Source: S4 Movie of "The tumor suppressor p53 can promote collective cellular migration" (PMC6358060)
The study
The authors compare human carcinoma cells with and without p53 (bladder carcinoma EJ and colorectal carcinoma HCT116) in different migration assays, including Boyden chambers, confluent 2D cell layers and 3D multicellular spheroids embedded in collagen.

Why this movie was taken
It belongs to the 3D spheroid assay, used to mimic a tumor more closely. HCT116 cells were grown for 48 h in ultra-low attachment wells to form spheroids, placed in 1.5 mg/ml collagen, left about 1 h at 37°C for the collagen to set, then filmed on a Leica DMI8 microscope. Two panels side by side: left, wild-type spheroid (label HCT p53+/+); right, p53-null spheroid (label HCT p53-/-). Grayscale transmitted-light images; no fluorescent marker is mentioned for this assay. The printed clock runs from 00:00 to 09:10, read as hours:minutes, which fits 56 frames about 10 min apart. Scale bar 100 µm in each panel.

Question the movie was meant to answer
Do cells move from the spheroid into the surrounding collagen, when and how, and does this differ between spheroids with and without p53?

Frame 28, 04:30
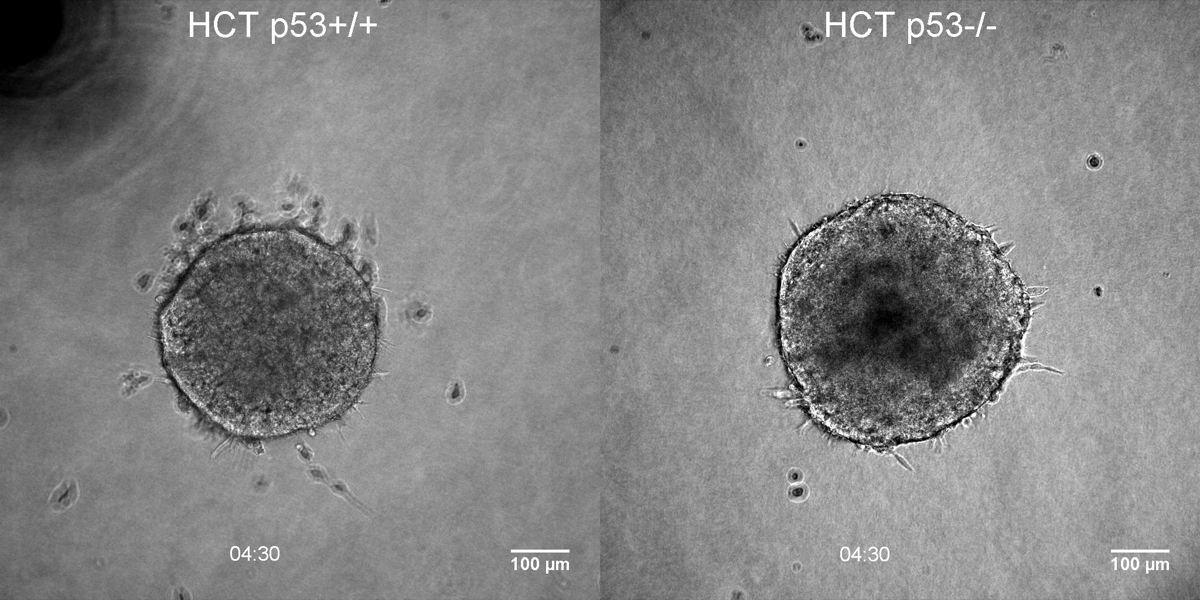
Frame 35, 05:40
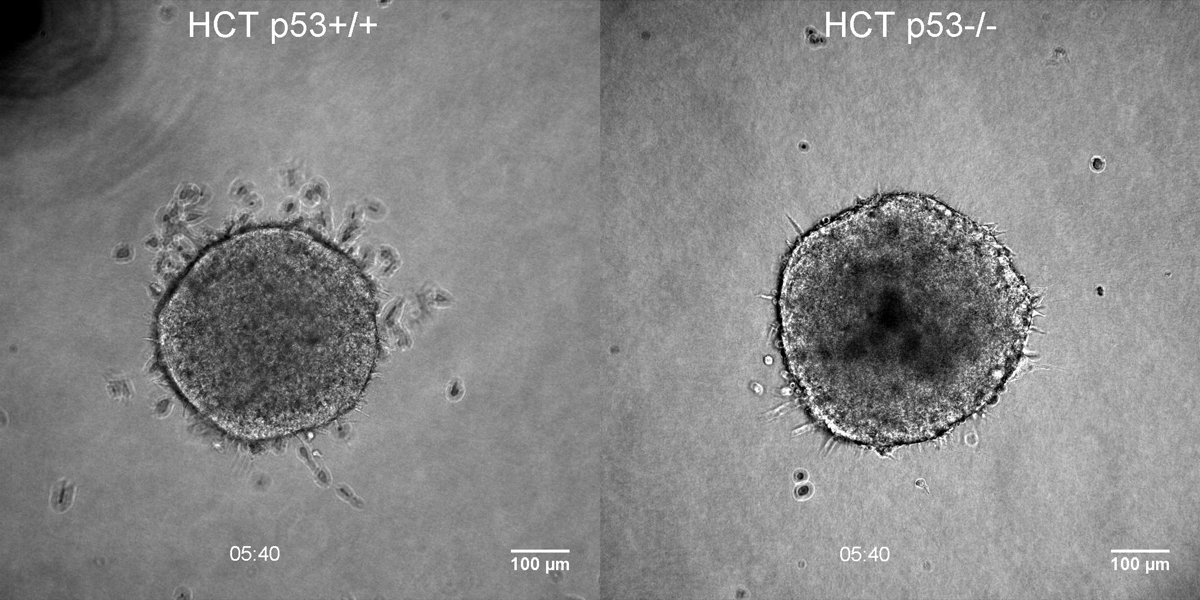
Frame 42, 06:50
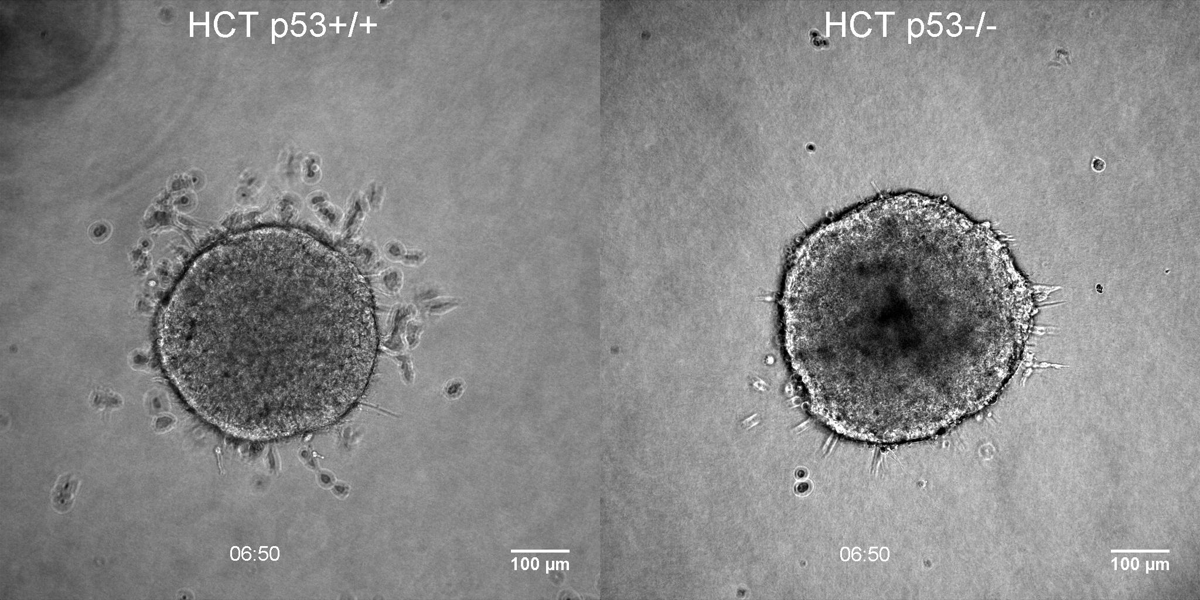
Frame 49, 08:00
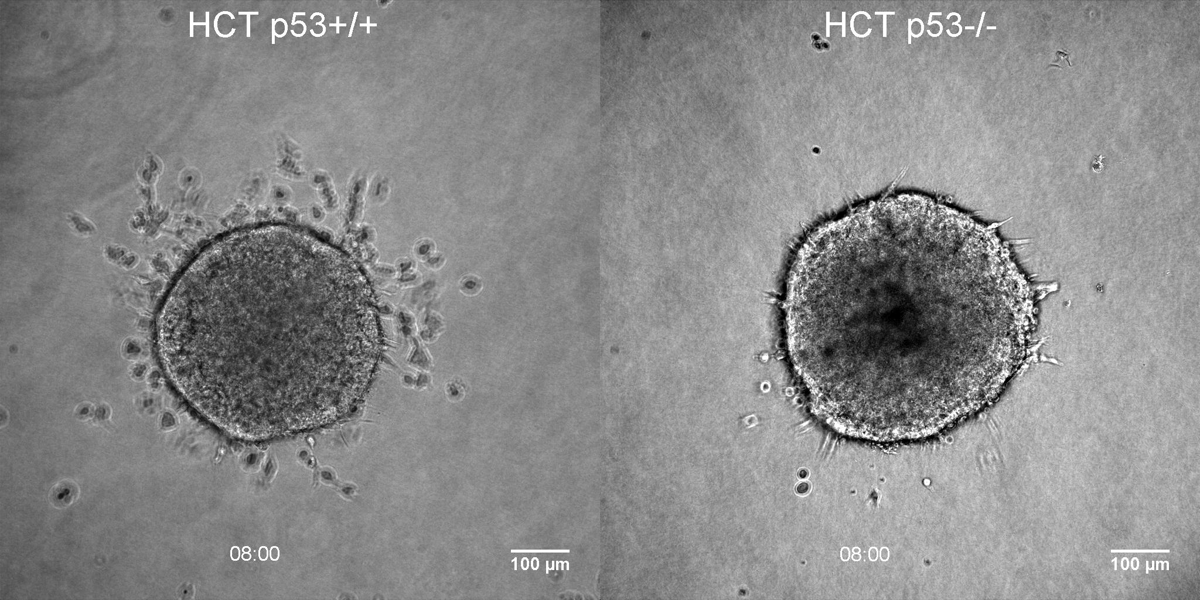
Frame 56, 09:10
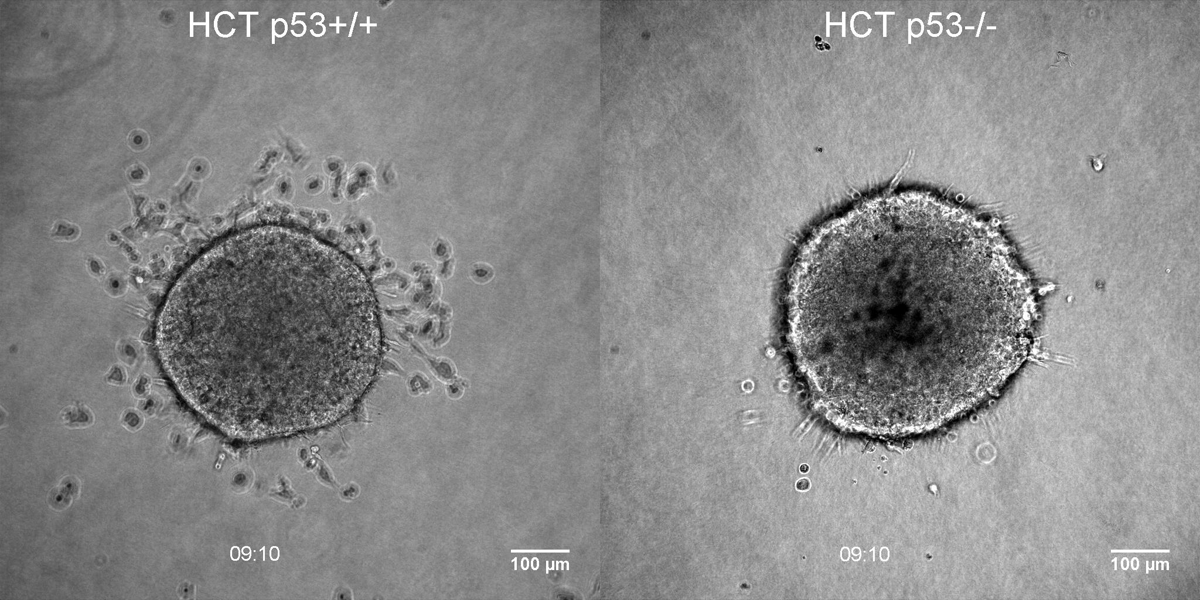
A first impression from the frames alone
Long p53-null processes are lost or break within one frame and leave bodies in the gel. Seen: at 04:40 a spike of about 50 µm below the rim is gone and a tailed body lies where its tip was. Near 05:20 and 06:10 lower-left processes part, leaving rounded or elongated pieces. At 07:50 a spike of about 75 µm vanishes in one interval and a ragged body appears at its former tip. That body slides back toward the rim by about 50 µm between 08:20 and 08:50 and breaks up. Inference: the tip may be so firmly anchored, or the rim cell so firmly held by its neighbours, that the process tears under tension. An alternative is a cell that jumps out and snaps its trailing tether. Either would mean the p53-null rim is mechanically active but fails at the step of pulling the cell body out. Whether the pieces contain nuclei cannot be told, so shed cytoplasts and small whole cells both remain possible.

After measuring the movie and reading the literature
Cancer-cell arms part, leaving active pieces behind
Four arms reaching from one p53-null tumor-cell ball into collagen were interrupted within ten minutes and left a rounded outer piece, three of which stayed for hours; one such event was also seen in each of two p53-expressing spheroids, so it is not special to p53 loss.

What could not be tested comes first: the movie has no nuclear label, no force measurement and one spheroid per genotype, so the content of the pieces, the cause of the break and any effect of p53 on its rate stay open. The idea that this is special to p53-null cells was tested and failed.

The first reader saw processes at the lower edge of the p53-null spheroid vanish within one frame and leave bodies in the gel. All four named events are real. Contrast along each process, compared with blank gel, is continuous in one frame and interrupted in the next, ten minutes later. In two lower-left cases (frames 32-33, 38-39) the gap opens mid-length, both halves stay and the gap widens. In two lower cases (frames 28-29, 47-48) the inner part is gone and a body sits over and just beyond the former tip. Neighbours and a loose doublet hardly move. One unbroken spike also showed a brief gap near its faint tip, so the case rests on lasting gaps with a separate body.

Three of four bodies persist for three hours or more. One lower-left piece stretches again at the end, and the 04:40 body regrows tails. The fourth returns about 43 µm toward the rim, shows a strand to it, and breaks into beads: perhaps still tethered, perhaps dying.

The same thing occurs with p53. In the wild-type half a process is continuous at frame 51 and parted at frame 52, with a gap that then widens. In the EJ p53-on panel a process separates between frames 24 and 25 and becomes a tadpole, then a sphere. Four against one in HCT spheroids of different size, with the wild-type rim crowded by escaped cells, is no rate comparison.

I read the events as processes or elongated cells coming apart. The lower-left pair looks most like scission, because the inner pieces round up too; event 1 looks most like a cell snapping its stalk; a pair of cells parting is not excluded.

The paper does not mention it; Fig 6 encloses spikes and round bodies alike. Its Fig 4 shows more E-cadherin in p53-null layers, which fits a held base but does not test it. Cell breakage during migration is known from Rac-deficient worm leader cells and DOCK8-deficient T cells. What remains new is six unlabelled events in three carcinoma spheroids. Nuclear and membrane labels at one-minute intervals would settle it.

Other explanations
1. Whole small cells leaving and snapping a stalk (about 0.35 for the set; the leading reading of event 1, already a spindle on a thin base at 04:20-04:30). Against, for LL1 and LL2: mid-length parting, with an inner piece that also rounds up.
2. Two cells in file parting company (about 0.25 for LL1 and LL2). Both halves round up; cannot be excluded without labels.
3. Death (about 0.4 for the late stage of event 2: beads and specks at frames 52-56). Against for the other three: persistence in all, with shape change.
4. Focus or tilt (about 0.05). A transient gap does occur near one unbroken spike's tip, but the four events leave a separate body and persistent gaps, and neighbours are unchanged.
5. Ordinary retraction: seen in a wild-type process at the lower right over frames 42-48, leaving no body; not what was scored.

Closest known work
Nearest: PMC10723291 (opened): a C. elegans migrating leader cell lacking Rac-pathway function splits into a nucleated cell and an enucleate patch, and it cites fragmentation of mammalian cells after Rac1 loss. Same: a migrating cell breaks and both pieces persist. Different: genetic cause, organism, nuclei resolved.
PMC13314484 (opened at keywords), DOCK8 review: migration-induced shattering ('cytothripsis') of T cells. Different: immune cells that die.
PMC10605924 (opened at keywords): 30-100 µm cancer-spheroid protrusions under tension, severed by laser. Different: no spontaneous breakage in the passages returned.
PMC4673294 (opened at keywords): HCT116 spheroids in collagen I; no scission in the passages returned; its movies not viewed.
PMC5342086 (opened at keywords): HCT116 p53+/+ protrusion tips rich in integrin beta1 attach to collagen.
PMC4552846 (abstract only): anucleate fragments bleb, so activity does not prove a nucleus.
Left as new: spontaneous separation of processes at carcinoma-spheroid edges in collagen, seen without labels, 6 events in 3 spheroids.

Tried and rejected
P53-null specificity: came out against, through one wild-type HCT and one EJ p53-on event. Spliced or repeated frames: none. Stage or focus jump as the cause: rejected at the four separations. Gap profile on unbroken processes: mostly continuous, but one transient 8 px gap near a faint tip. Automatic outlines for body volume against whole-cell volume: failed, so no volume argument is made. A growing ring at the lower right (frames 28-38) was not counted: no process precedes it. Upper rims of both spheroids, every third frame: no further event in the null panel; wild type too crowded to score. Ten title-and-abstract searches found no paper on spontaneous scission in carcinoma spheroids; this is a limited search.

